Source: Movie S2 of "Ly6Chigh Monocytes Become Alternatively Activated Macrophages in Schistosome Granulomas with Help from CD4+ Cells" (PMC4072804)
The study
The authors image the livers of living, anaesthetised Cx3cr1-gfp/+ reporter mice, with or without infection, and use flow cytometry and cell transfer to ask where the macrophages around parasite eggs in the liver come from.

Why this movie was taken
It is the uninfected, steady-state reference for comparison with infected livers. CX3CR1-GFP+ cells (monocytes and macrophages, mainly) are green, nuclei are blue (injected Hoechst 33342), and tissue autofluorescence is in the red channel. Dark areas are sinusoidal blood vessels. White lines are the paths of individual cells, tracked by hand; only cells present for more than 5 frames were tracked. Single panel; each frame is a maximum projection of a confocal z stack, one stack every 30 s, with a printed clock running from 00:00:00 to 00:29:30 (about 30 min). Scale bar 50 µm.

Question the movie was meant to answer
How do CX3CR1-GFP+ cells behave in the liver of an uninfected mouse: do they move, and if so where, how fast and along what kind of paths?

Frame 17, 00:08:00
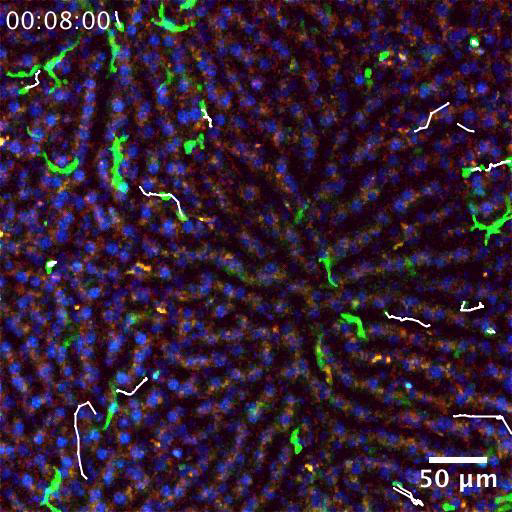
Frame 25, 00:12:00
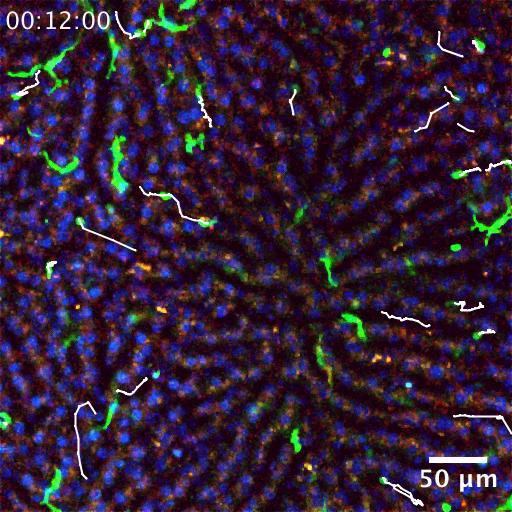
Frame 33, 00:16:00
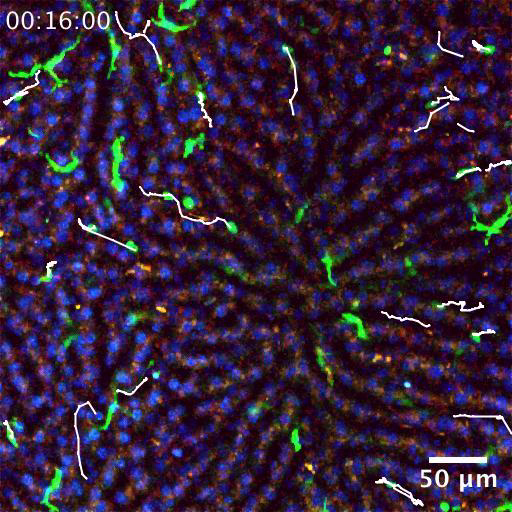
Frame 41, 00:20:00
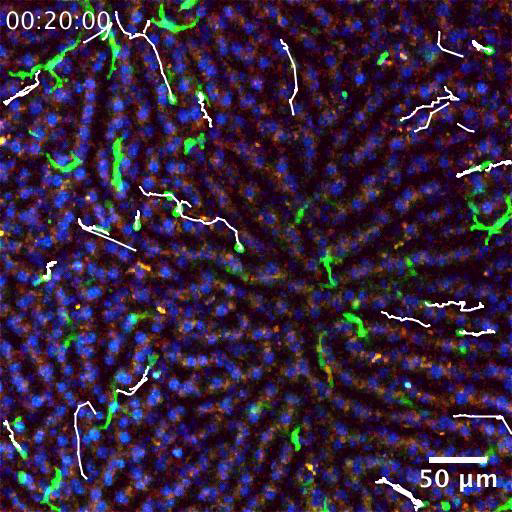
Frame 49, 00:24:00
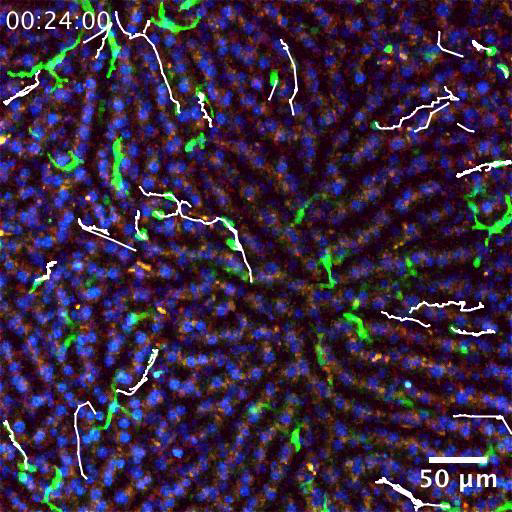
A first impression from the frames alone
Fast movers with a readable direction all go outward, so blood may flow away from the convergence in these channels. Seen: both tracked dashes (about 55 and 80 µm/min) and the faint body that becomes a streak farther along the wide channel run away from the convergence, while slow crawlers go both ways. At 9:00, three faint bodies lie in file over roughly 45 µm in the channel leading to the first dash's starting point. By 10:00 the dasher looks faint and split, and by 10:30 it is compact and nearly stopped. Inference: this could be one cell slowing from flow into arrest, instead of an active run against flow. The convergence would then be an inlet, or flow would be locally reversed. Established: a radial pattern of sinusoids usually suggests a central venule, which makes outward flow surprising. The earlier notes assumed a central venule without evidence of flow.

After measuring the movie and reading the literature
Fast liver monocytes mostly hop outward, crawlers mixed
In one uninfected mouse liver, the five tracked blood monocytes with clear steps well above crawling speed all hopped away from the point where the capillaries converge, while slow crawlers went both ways; this hints at outward blood flow in those channels, but flow was never measured and one slightly slower cell went inward.

Whether blood flows outward here cannot be tested: there is no plasma or red-cell label, no zonation stain and no separate planes. What can be counted is the direction of cells moving faster than crawling.

Liver sinusoids carry blood from portal vessels to a central venule, so a star of straight channels usually means inward flow. The first reader noticed fast cells running outward. Both dashes do. Dash 1 covers 54 µm outward in a minute and arrests; dash 2 makes steps of 18, 45 and 44 µm with a pause. The wide-channel body also moves away, though its channel does not point straight at the convergence. Drift is negligible.

I found three more outward hops. Among tracked cells with clear radial steps of at least 25 µm/min, 5 of 5 go outward (p=0.06). Lowering the cut-off to 21, just above the crawling range the paper gives, adds one cell that moves inward at 23 µm/min: 5 of 6, p=0.22. I chose these cut-offs after looking. Two other fast tracked cells move sideways. Untracked bodies lean outward but include two possible inward pairs. So "all go outward" is too strong; "mostly outward, in few cells" is fair.

Movie S1 shows the same field, apparently at another time. Its one yellow-tracked fast cell also goes outward, then down a side channel. This repeats the event but not in a separate animal. In Movie S4, an infected liver, long steps go both ways, and those nearest a convergence go inward.

Crawlers go both ways. Dash 1, after arresting, crawls back along its own channel. One cell slowing from carried motion into arrest fits best, but the three bodies at 9:00 may be one cell in successive planes or three cells.

Steps of 40-90 µm/min are probably carried rather than crawled, so the hops may report flow; that is inference. I put outward flow in these five cells' channels at about 50%, and an inlet identity for the convergence at about 20%. Cross-flow towards the neighbouring upper-left vessel is a good alternative, and nuclear dye brightness does not decide.

The source reports rapid transit, and in the passages and Figures 3-4 I read, it gives no fast-cell direction relative to the convergence. PMC10945343 maps CX3CR1 cells around central veins, not hop direction. What remains new is five cells' direction: a modest lead.

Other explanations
1. A is an ordinary central venule with inward flow, and outward hops are active runs or chance: about 30%. For: straight radial sinusoids are the textbook pericentral pattern (established knowledge); 5 of 6 is not significant. Against: most hops exceed the reported crawling range.

2. Local cross-flow or temporary reversal towards a neighbouring vessel, A still a central venule: about 30%; overlaps with outward local flow. For: wide-channel cells head to the upper-left vessel; S1's cell turns into a side channel. Against: hops diverge at several angles.

3. Wrong links between different cells: about 15% for the set. Against: single bodies before and after in dash 2 and the top-middle and right-edge hops. Live for frame 19, the wide channel and both inward pairs.

4. Drift or duplicated frames: excluded.

5. Hoechst brightness as zonation: dimmer near A (net 72 against 112), but mostly a left-right difference; undecided.

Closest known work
Nearest opened: PMC4072804 (the source, passages and Figs 3-4): fast Ly6C-high transit and crawling said to be independent of flow. Same cells and movie; left as new is only the direction of 5 fast cells relative to the convergence. PMC10945343 (opened in passages): CX3CR1-GFP cells mapped relative to the central vein (oil-treated controls: 1% around the vein, 29% at the lobule margin), mobile cells in vessels faster; no hop direction in the passages read. PMC1073691 (NKT cells patrolling sinusoids): tried, not in the open collection, so a close precedent could not be checked. Found by search, not opened: PMC5742122, PMC8485030, PMC7527534, PMC10503216.

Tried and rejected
Hoechst and autofluorescence as zonation markers: confounded by a left-right difference and depth. Crawlers biased inward: an early impression, rejected after tracing crossing tracks. Automatic steps across crossing tracks gave false 60-190 µm/min jumps ('mid', late 'rtop') and jumps in 'ulwide', discarded. The bottom track's first 22 µm/min step was an artefact of my starting guess; its real steps are <=20 µm/min, outward, so it is not counted. Blue/green offset at frame 19: not decisive. S1 pair linking also joined crawlers to fast bodies, ignored. "Outward only" as a strict rule: rejected, one cell at 23 µm/min goes inward.

